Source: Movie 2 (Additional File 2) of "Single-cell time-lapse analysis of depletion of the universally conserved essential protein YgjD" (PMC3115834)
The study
The authors put the essential Escherichia coli gene ygjD under an arabinose-inducible promoter, switch its expression off by moving cells to glucose medium without arabinose, and use time-lapse microscopy and single-cell tracking to measure cell size, elongation rate and the interval between divisions.

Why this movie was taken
It is the wild-type reference. Strain MG1655, with its native ygjD gene unaltered, was washed, diluted and placed on a pad of LB agar with 0.4% glucose under a cover slip at 37°C. No fluorescent marker is described for this movie; the single grey-scale panel looks like phase contrast, with cells dark on a grey background. The caption gives 100 frames, one per two minutes, compressed into 10 s; some frames in the file appear to be repeats, so the exact time per file frame is uncertain. No clock is printed. Scale bar 5 µm.

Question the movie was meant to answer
How do wild-type cells elongate and divide on this medium, and what happens to their size over successive generations?

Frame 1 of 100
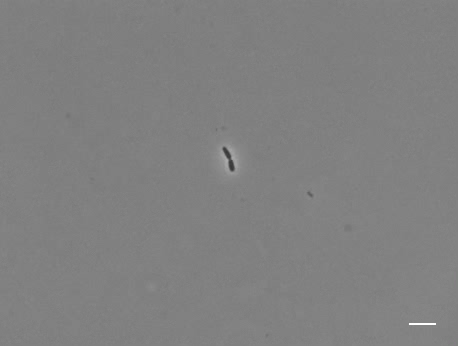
Escherichia coli MG1655 grows as a rod: MreB-guided enzymes insert new peptidoglycan along the side wall while the diameter stays nearly constant, so added mass appears as added length. Division is built at mid-cell, where the FtsZ ring recruits the septum-making machinery once the Min system and nucleoid occlusion have confined it there. In rich medium at 37°C the two processes are known to stay balanced, with cells doubling in roughly 20 to 30 minutes and new replication rounds starting before earlier ones finish. Here ygjD is native, so glucose should not switch it off. The movie therefore sets the normal elongation rate, division interval and size against which YgjD depletion can be judged, including any effect of moving cells to fresh medium and a pad.

The founder is at the end of a division, or just past it: two rods of about 2.5 µm lie end to end, joined or touching at a deep constriction and slightly bent there. Their near-equal lengths fit a mid-cell septum. Phase contrast cannot show whether the cytoplasms are already sealed apart. Both are short and evenly dense, as expected of intact newborn cells, but one frame cannot show whether they are already growing or still adjusting after the wash.

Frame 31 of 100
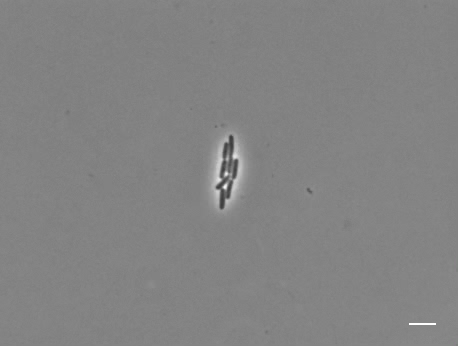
Both sisters grow and complete two rounds of division, and their growth speeds up on the way: two cells become four by about frames 16–17 and eight by frames 31–32. They are already longer by frame 6, so there is no long lag after the wash. Summed cell length rises nearly sixfold, from about 5 to 28 µm, but it doubles at first in roughly 15 frames (frames 1–10) and later in 10 to 11, near 22 minutes if each frame is two minutes.

The first round is nearly synchronous, each sister constricting at mid-cell when about 5.5 µm long. The second is less so: one cell constricts at frame 25 when only about 5 µm long, two near frames 28–30 at about 6 µm, and the last at frame 31 at about 7 µm. Size at division therefore varies but rises on average, and the youngest cells, mostly 3 to 3.6 µm, exceed the 2.5 µm founders. This probably reflects adjustment to fresh rich medium: in nutrient upshifts, bacteria transiently delay division and add extra volume before settling [PMC10163005].

The first sisters slid side by side after separating. Later, elongating neighbours push the file out of line and one cell turns obliquely, probably by mechanical buckling under the pad rather than motility.

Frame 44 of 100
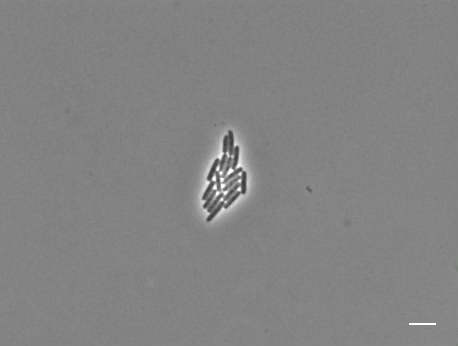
The population completes a third balanced round of growth and division, going from eight cells to about sixteen. Up to frame 37 the eight cells mainly elongate, reaching roughly 5 to 6 µm. Most then split at mid-cell by frame 40, so the lineages are still nearly synchronous, as expected only a few generations from one founder. Summed length roughly doubles over the 13 frames, with no sign of slowing, so nutrients and space are probably not yet limiting.

Newborns of about 3 to 3.5 µm resemble those of the previous round, and length at division is also similar. Cell size therefore seems to be levelling off after the initial increase, though a steady state is not yet proven.

The oblique cell rotates almost across the file, then divides. Its descendants and their neighbours pack side by side, so growth pressure is probably converting the file into a two-dimensional patch of locally aligned cells. The paler interior cells probably reflect overlapping phase halos, not lost contents.

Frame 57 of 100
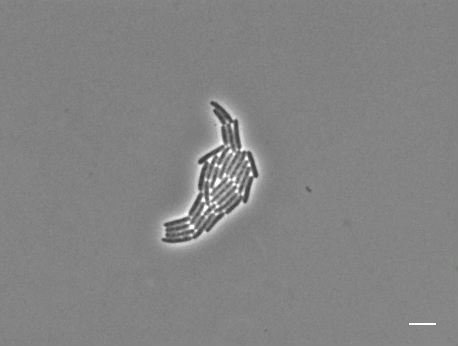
The microcolony completes a fourth round of growth and division, and its cells hold much the same size cycle as before. About sixteen rods lengthen to roughly 5.5 µm by frame 48. Most then divide at mid-cell by frame 51, giving about 32 daughters near 3 to 3.5 µm, which have regrown to around 5 to 5.5 µm by frame 57. This division wave comes about 11 frames after the last, or near 22 minutes if frames are two minutes apart. The repeated birth and division lengths strengthen the case that size has settled after its initial rise. Interior and edge cells elongate similarly, so crowding is not yet visibly limiting growth.

The new division sites act as mechanical hinges. After division, a row of four side-by-side daughters swings away from its sisters as a block, and an edge pair kinks at its junction. Growth pressure, with lateral adhesion or confinement under the pad, probably drives this bending. Small gaps open between cell ends, and some narrow as neighbours elongate.

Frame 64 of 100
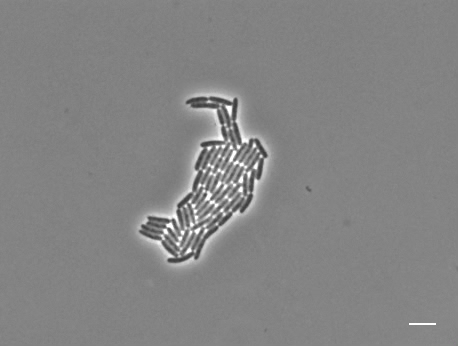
The microcolony carries out a fifth round of division, going from about 32 to roughly 60 cells. The first sister pairs separate by frame 59, most by frames 61 to 62, and a few at the lower flank only by 63 to 64. The wave comes about 11 frames after the last, so the cycle has not slowed. It spreads over about six frames, much as the second round already did among only four cells (frames 25–31). Small differences in growth and division timing have therefore been present from early on, and they are not clearly widening. Cells again divide near 5.5 to 6 µm into daughters of about 3 to 4 µm, and none forms a filament. Elongation and septation therefore remain coupled in this wild type.

Fresh septa again yield first under growth pressure: edge sisters kink at their junctions, and the four-cell block, once divided, folds into a chevron of two rows. The upper arm also bends sideways, while interior cells stay aligned, probably because their neighbours brace them.

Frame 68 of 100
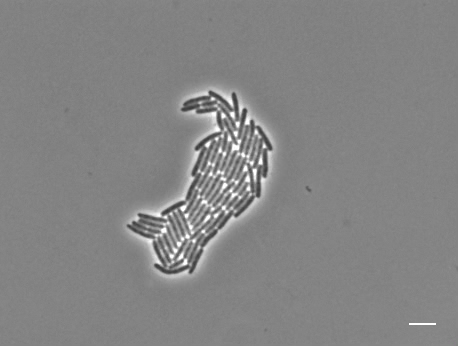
The microcolony is now in the elongation phase between division waves. Most cells lengthen by roughly a third over these four frames: the outer row of the lower fan goes from just under 4 µm to about 5 µm. That fits the 11-frame cycle seen before, and I see no general round of septation yet. Interior and edge rods still grow alike, so nutrients are probably not limiting.

Because each rod grows only lengthwise, this growth drives the cells to rearrange. The narrow upper arm buckles gradually, then shifts abruptly between frames 66 and 67: its end-to-end contacts slip, its cells slide alongside one another, and the neighbouring shoulder block pushes up past its base. Poorly braced files probably store compression until contacts give way. Two edge cells, at the lower tip and upper flank, bow as they lengthen to about 5.5–7 µm. Their walls may be flexing under load, or the lower one may be hinging at a forming septum.

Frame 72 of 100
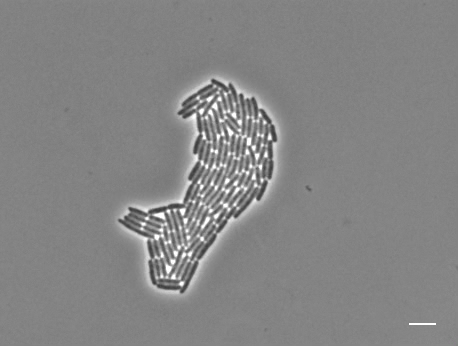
The microcolony enters its sixth round of division, taking it from about 60 cells toward 120. Septa split the outgoing fan and many interior rods by frames 69 to 70, and most others follow by 72, while a few edge rods near 5.5 µm are still undivided. Most new cells are about 3 µm long. This wave comes roughly 9 to 11 frames after the last, so the cycle shows no clear slowing and the size range is holding.

The bowed cell at the lower tip was probably hinging at a septum: by frame 70 two daughters meet at an angle, and one then swings parallel to its neighbours while the other stays crosswise.

The upper arm fails as a separate column. Between frames 70 and 71 the growing shoulder overtakes its base, and its cells snap into side-by-side rows. The rest of the colony changes gradually, which favours local release of growth pressure over a time gap. The colony becomes more compact there, with a few oblique rods trapped between aligned domains.

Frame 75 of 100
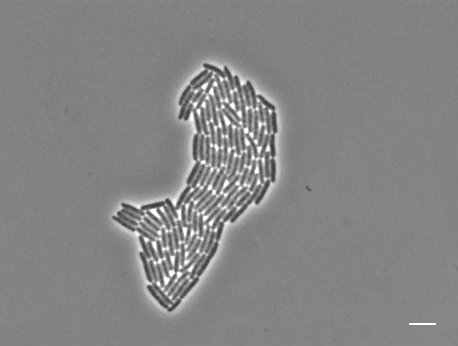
The microcolony is back in elongation after its sixth division round, with a few late cells still finishing septation. Clearly outlined edge rods on the inner flank lengthen from about 3.5–4 to 4.5 µm, and the colony's long axis extends steadily by roughly 15%. Growth therefore shows no obvious slowing, although axis length also depends on how cells rearrange.

Late divisions again create hinges. Long rods in the remnant of the upper arm are split by frames 73 to 74, and their outer daughters fold down against the flank. In the edge pair beside the fan, one sister turns steeply at their junction and joins the neighbouring aligned block.

Elongating files also push the lower tip outward into a point, while its crosswise rods pivot to lie obliquely along its edge. At the waist, rods rotate out of line with the upper body, and the outer edge becomes indented. Uneven growth pressure probably bends the colony where it is narrowest and least braced; these shifts are gradual, so motility is unnecessary to explain them.

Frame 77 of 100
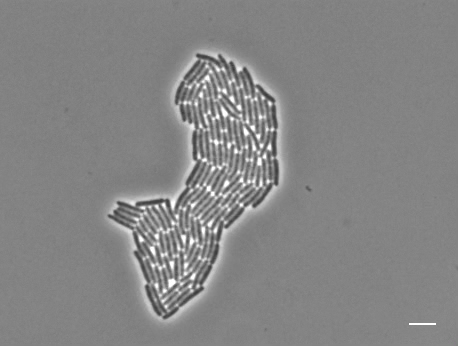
The microcolony is still in the elongation phase between its sixth and seventh division rounds. Clearly outlined edge rods lengthen by about 10–20% in two frames: one on the inner flank goes from about 4.7 to 5.3 µm, and the crosswise rod at the fan's edge from about 4.3 to 5.1 µm. That roughly matches the 11-frame doubling seen earlier. Many cells are now close to their usual division length, but no general septation wave has begun. Interior rods lengthen alongside edge ones, so crowding still has no obvious effect.

Growth also closes the fold left by the collapsed upper arm. Its outer daughters lie apart from the inner flank at frame 75; by frame 77 they swing in and pack side by side against it, probably pushed by elongating neighbours. At the lower tip, the edge pair turns more nearly parallel to the colony's long axis, while crosswise rods slide outward and protrude at the opposite edge. Rods at the unbraced margin seem freest to pivot, whereas the aligned interior rows largely keep their order.

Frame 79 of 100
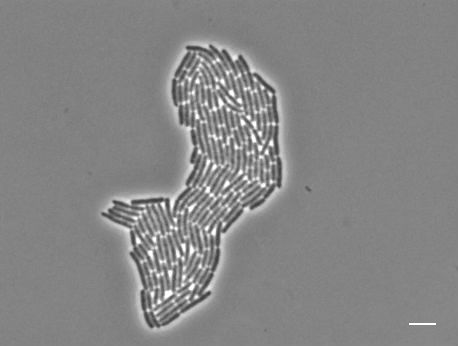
The microcolony begins its seventh division round, about ten frames after the sixth began, so the cycle still shows no clear slowing. The long rod on the inner flank, about 5.5 µm, is still one outline at frame 78, but by frame 79 it is two daughters of roughly 3 µm meeting at an angle. An edge rod on the opposite flank at the waist and one at the lower tip also split. Rows of short cells inside the waist suggest that interior rods are dividing on the same schedule.

Other cells are later in the cycle: the crosswise rod along the fan's edge reaches about 6 µm and the one protruding at the tip about 6.5 µm, neither clearly divided. These lie near or slightly above the usual division length, and probably reflect ordinary cell-to-cell variation, not a failure of septation.

Continuing elongation pushes the ends apart, lengthening the colony by about 7–8%. At the upper shoulder, rods arch between two differently oriented domains, probably bending under their neighbours' growth.

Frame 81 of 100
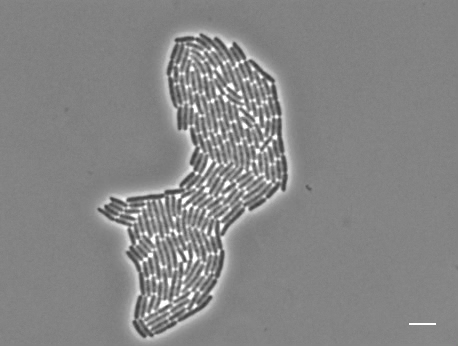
The microcolony carries its seventh division round through much of the population, from about 120 toward 240 cells, so the cycle still keeps roughly the earlier pace. Rods about 5–5.5 µm long on both flanks of the upper body become pairs near 3 µm by frame 81, and oblique interior rods divide too. The rod protruding at the lower tip now appears split, which supports ordinary timing variation over failed septation. The fan's crosswise edge rod reaches about 7 µm with no clear septum, making it a late divider, though its constriction may be unresolved.

Growth acting on fresh junctions reshapes the margin. The curved waist rod beside the cleft divides by frame 80, and its outer daughter swings crosswise, bridging to the fan and closing the cleft by frame 81. The projecting rods at the fan's corner divide and kink into a bundle, and the lower-tip pair bends at its junction. The colony lengthens by about 7–8%, with no visible sign of crowding slowing growth.

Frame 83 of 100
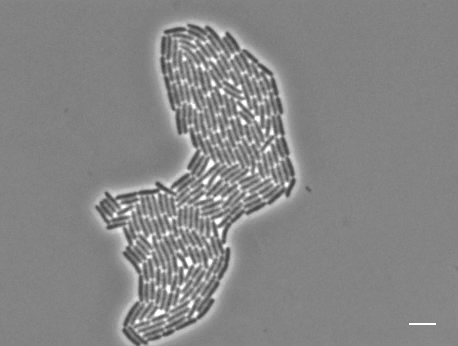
The seventh division round is now finishing in its late cells, while most newborns have returned to elongation. The fan's crosswise edge rod, about 7 µm long at frame 81, is two daughters of roughly 4 µm by frame 83. An upper flank rod near 5.5–6 µm also splits into short sisters. Their septation supports ordinary variation in division timing. The colony lengthens by about 6% over the two frames, so crowding still has no obvious effect on growth.

Fresh junctions again act as hinges. The projecting bundle at the fan's corner keeps its outward direction through frame 82, then its outer daughters swing sharply crosswise to the cells behind them by frame 83, probably releasing compression stored in the file. The short rod bridging the former cleft tilts one end outward, apparently wedged out by lengthening neighbours. On the opposite side of the waist, edge cells kink at their junction. The interior of the upper body largely keeps its order, as expected where rods brace one another.

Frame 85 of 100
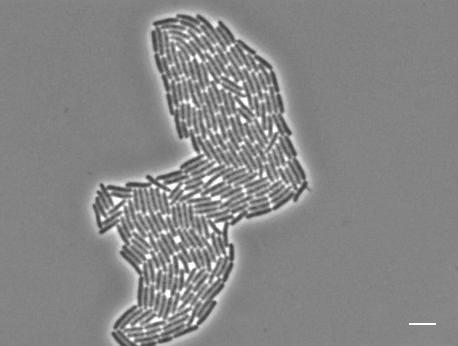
The microcolony is now mainly in the elongation phase between its seventh and eighth division rounds. The paired edge rods at the inner bend of the waist lengthen from about 3.9 to 4.4 µm, and the upper body extends by roughly 9% along its diagonal, with no general septation wave. Growth shows no obvious slowing, though part of that extension may come from cells rearranging.

The waist behaves like a loaded joint. Its inner-bend rods swing progressively from steeply oblique to nearly in line with the waist files, closing the gap beside them. On the opposite side, a triangular gap opens at the junction with the fan. Elongating files probably drive this rotation, pushing the upper body's lower corner outward by about 2 µm.

The fan's corner bundle keeps turning and splays around a widening gap. Its daughters probably pivot easily because few neighbours brace them. The lower tip now leaves the field, so whole-colony length is no longer a reliable measure of growth.

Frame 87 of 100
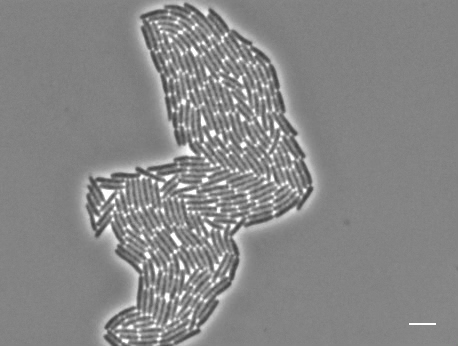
The microcolony is late in elongation before its eighth division round, still growing without a visible slowdown. Aligned rods along the upper edge of the fan lengthen from roughly 4.5 to 5.3 µm in two frames, close to the rate expected for an 11-frame doubling. Interior rods lengthen too, and no general septation wave is visible, as expected about eight frames after the last one began.

The waist keeps turning as a joint, with the sides now reversing roles. Its inner-bend rods swing into line with the waist files, mostly by frame 86, and a notch then opens where they pull away from the upper body. On the opposite side, the triangular gap largely closes as oblique rods rotate and pack into it.

Inside the fan, a small end-to-end gap stretches into a rod-shaped slot. No cell occupied it before, so this is probably separation under uneven neighbour growth or sliding, not lysis. The fan's corner bundle largely keeps its splayed arrangement.

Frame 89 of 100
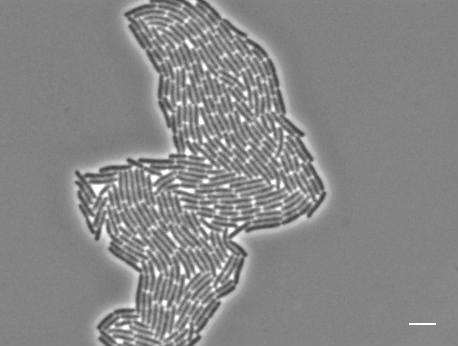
The microcolony is still elongating, and most cells now approach division length for the eighth round. In the fan's side-by-side block near its upper edge, rods lengthen together from about 4.7 to 5.3 µm, and many edge rods reach 5–6 µm. The colony's side corners move outward steadily, again without an obvious slowdown. About ten frames after the seventh wave began, no general septation is yet clear, although early constrictions could be hidden among interior halos.

Growth pressure bends the margins at cell-end junctions. Beside the cleft between waist and fan, an edge rod bows by frame 88, then swings outward by 89, making a sharp corner. The upper body's inner flank also changes from nearly straight to kinked as its outer rods rotate, while its lower rods close the notch at the waist. Inside the fan, neighbouring rods squeeze the empty slot into a narrow wedge, supporting its origin as a transient packing gap, not a lysed cell.

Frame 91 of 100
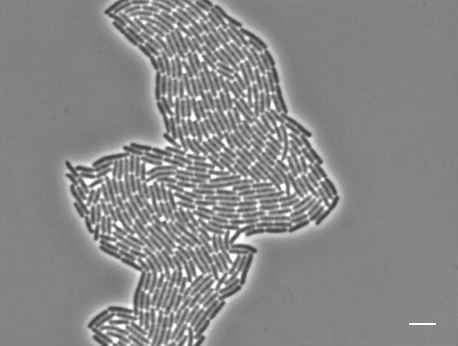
The microcolony begins its eighth division round, about 11 frames after the seventh began, so the cycle still shows no clear slowing. On the fan's outer flank, an edge rod near 7 µm becomes two daughters of about 4 µm by frame 90. In the fan's side-by-side block, rods of about 5.5–6 µm give way by frame 91 to shorter cells near 4 µm, apparently by septation. Many short interior rods in the upper body suggest the same, but halos make counting uncertain. Near the outer shoulder, a bowed interior rod is still about 7 µm and undivided, probably a late divider.

Growth continues to reshape the margins. Beside the cleft, the edge pair swings outward and opens a triangular gap behind it. At the base of the upper body's inner flank, an end rod pivots outward. The fan's splayed corner bundle folds back toward the flank, shrinking its central gap, and the wedge inside the fan closes by frame 90, again consistent with packing, not lysis.

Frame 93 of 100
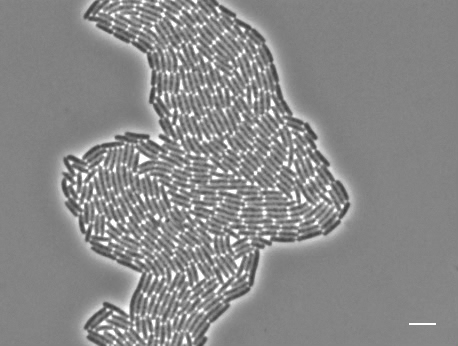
The eighth division round now runs through much of the microcolony, while the first rods probably begin to leave the single layer. In the fan's interior near the waist, a grey, blurred patch forms by frame 92, and beside it one spot well under 1 µm across turns darker by 93 while surrounding cells remain sharp. A rod end tilting over or under its neighbours would do this; a focus change would not be so local, and lysis should pale a cell.

Elongation and septation show no slowing. At the outer shoulder, an edge rod of about 6 µm becomes two sisters near 3 µm that kink at their junction by frame 93. A similar rod at the outer corner splits by frame 92, and its daughters pivot to round off a sharp point. The long interior rod near the shoulder stays about 7 µm with no clear septum but straightens, so its bend was probably elastic and imposed by neighbours.

Growth closes the cleft between waist and fan: the outward-swung edge cells tilt toward the waist by frame 92, then are packed against its lower files by 93. Small triangular gaps remain because the two domains meet at an angle. The upper body's end also swings outward by about 4 µm.

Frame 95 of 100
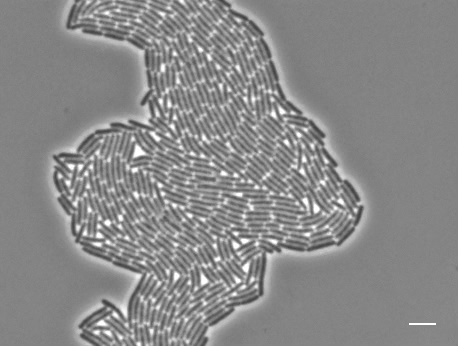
The microcolony is coming out of its eighth division round, and the newborns are returning to elongation. A bracket of side-by-side rods behind the outer corner lengthens from about 3.6 to 4.3 µm, and edge rods below it from roughly 4.6 to 5.2 µm. The colony's broadest span grows about 7% in two frames, close to what area doubling every 11 frames predicts, so crowding still does not visibly slow growth. It probably does disturb the layer: the dark spot in the fan's interior near the waist is larger and clearer at frame 94, and grey patches and blurred rods persist there at 95, although that frame is slightly soft throughout. The long interior rod near the shoulder now appears split, with one half about 3.5 µm long, supporting late division over failed septation, though halos blur the junction.

Unbraced rods yield most to this growth. One edge cell on the upper body's inner flank pivots outward from frame 94, probably wedged loose at a cell-end junction, while the body's end curls outward by another 3–4 µm. In the crease below that flank, edge rods of the side lobe are pressed against the upper body, and a triangular packing gap persists behind them.

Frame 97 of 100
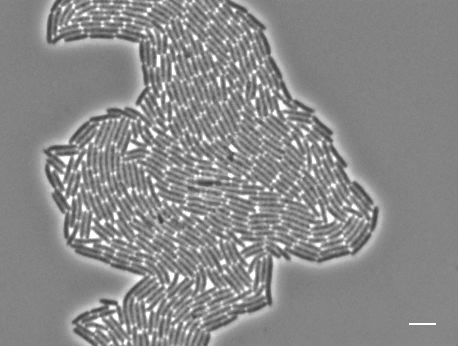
The microcolony keeps elongating between its eighth and ninth division rounds, and growth pressure probably pushes rods out of the single layer at more than one interior site. The dark spot in the fan's interior near the waist becomes a distinct patch almost 2 µm long by frame 96 and stays through 97. Near the middle, a second site appears: one rod is slightly dark at frame 95, blurred at 96 and distinctly dark by 97, beside unusually pale neighbours, and another small dark spot shows nearby at 97. Stacked cytoplasm would darken phase contrast, and tilted or lifted cells would blur or pale, so overlap or tilting is likelier than lysis. Frames 95 and 97 are slightly soft overall, but the patches are also present in sharper frame 96. In other *E. coli* colonies under agarose, escape from the plane likewise starts near the centre, explained by accumulated compression [PMC4208374].

Expansion itself does not slow: the broadest span grows another 8% or so. Edge rods relieve pressure sideways, the upper body's end curling outward by about 4 µm. By frame 97, neighbours shrink the triangular gap inside the crease, supporting its origin in packing.

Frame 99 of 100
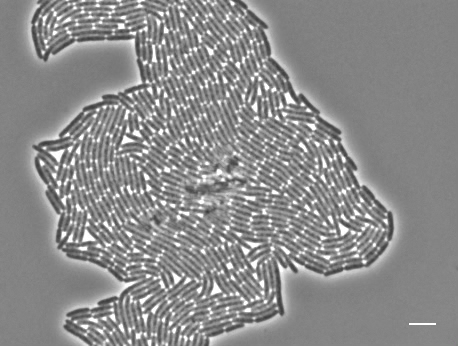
The microcolony is probably building a second layer in its interior, as compressed rods escape upward or downward between cover slip and agar. The central dark patch grows from about one cell long at frame 97 to an irregular streak of roughly 11 µm by frame 99, with blurred neighbours. Darkening spreads beside it, and the earlier side patches persist. Surrounding cells stay sharp, weakening the focus explanation, and lysis should pale cells, not darken them. The streak follows the local rod axis, suggesting that lifted cells and their neighbours slide over one another as they elongate.

The ninth division round also begins at the margin. Around the lobe at the outer corner, four edge rods constrict by frame 98 and are paired daughters by 99; one of about 6.5 µm yields two near 3.7 µm. On the side lobe's lower margin, an edge rod near 7 µm also splits in two. Outward expansion continues, with the broadest span growing about 8%. The upper body's end curls another 3–4 µm, and an edge rod at the crease swings to bridge both domains. Growth thus still spreads the margins, where cells can move sideways, while the braced centre yields vertically.

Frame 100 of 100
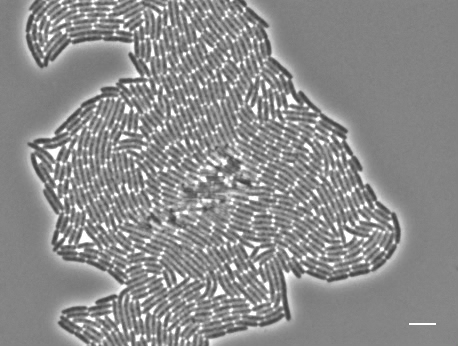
The microcolony keeps pushing compressed cells out of its plane, and the lifted region spreads sideways. The compact dark streak breaks within one frame into several patches scattered among blurred rods over roughly 12 to 13 µm, while the smaller side patch becomes two about 4 µm apart. Lifted cells are probably tilting, sliding and wedging neighbours out, so the streak described earlier was a transient arrangement, not an established file. The rods around them stay sharp, so local stacking remains likelier than defocus or lysis.

In-plane growth continues: the broadest span gains about 3%, as expected for area doubling every 11 frames. An edge rod on the upper body's inner flank pivots outward. The ninth division round, begun around the outer corner, now also shows on the fan's outer margin and near the upper body's end, where edge rods split into short pairs; interior progress is hard to read.

Across the movie, wild-type cells complete about eight rounds at 10 to 11 frames each after a slower start, and enter a ninth. Size rises early, then stays near 3–4 µm after division and 5.5–6 µm before it, apart from occasional 7 µm late dividers, without progressive shrinkage or filamentation.

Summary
*E. coli* MG1655 couples side-wall elongation to mid-cell septation, so each rod grows at nearly constant width and then halves. Two newborn sisters of about 2.5 µm (frame 1) become four cells by about frame 16, eight by 31, about sixteen by 40–42, 32 by 51–53 and 60 by 64. Further rounds near frames 69–72, 79–83 and 90–95 bring the colony to several hundred, and a ninth begins at the margins by 98–100. Summed cell length first doubles in about 15 frames (1–10), then in 10–11. Colony area doubles steadily every 11 frames from frame 40 until the colony reaches the field's edge at 83, about 22 minutes at the caption's two minutes per frame. Expansion shows no slowing through frame 100.

Because rods push only lengthwise, growth also shapes the colony. The first file buckles into aligned patches; the upper arm compresses, slips (66–67) and collapses into side-by-side rows (70–71). Margins kink at fresh division sites, while braced interior rods largely keep their order. From about frame 93 on the fan side, and 95–97 centrally, interior cells darken and blur, probably because compression lifts them into a second layer.

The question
The movie answers most of it. Wild-type cells elongate as rods and divide near mid-cell in regular, partly synchronous rounds, shown well in frames 1–64, where cells can be followed individually. Size rises early: founders are about 2.5 µm, second-round cells divide at about 5 to 7 µm, and newborns reach about 3–3.5 µm (frames 1–31). It then stays near 3–4 µm soon after division and 5.5–6 µm before it, with no filamentation or progressive shrinkage (frames 31–95). Occasional cells reach about 7 µm, and some visibly divide later (81–83, 89–90, 97–99).

Later values rest on selected cells; halos, cells leaving the field and final stacking prevent complete lineages. No consecutive frames are identical, which supports the caption's timing, but no clock confirms it. Single-cell rates need tracking, and comparison with depletion needs the other movies.

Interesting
1. A second layer probably begins inside (frames 93–100), while margins still expand. Compression may exceed the pad's and cover slip's confinement, as in other colonies that leave the plane near their centre [PMC4208374]. The smaller TB80 colony on arabinose shows no obvious dark patches by its frame 100, which fits a size threshold but is only one colony of another strain. Fairly confident, since patches persist in sharp frames; lysis is unlikely because cells darken. Z-stacks of cytoplasmic GFP on pads of varied stiffness would test it.

2. New division sites act as hinges, letting edge sisters kink or swing (for example 61–64, 79, 81–83). Septation may thus set where a colony folds. Confident of the kinking, less of its cause. Test by filming FtsZ-inhibited filaments, which should bend smoothly, and adhesion mutants.

3. Division waves stay recognisable for eight rounds, although timing already spreads over about six frames in the second (25–31) and late dividers appear (81–83, 91–95). The spread does not clearly widen, so variation in generation time may be small, correlated between relatives, or corrected by size control. Moderately confident, because interior counts are uncertain. Track lineages with a membrane or FtsZ marker, and compare birth size, added length and interval across sisters and cousins.

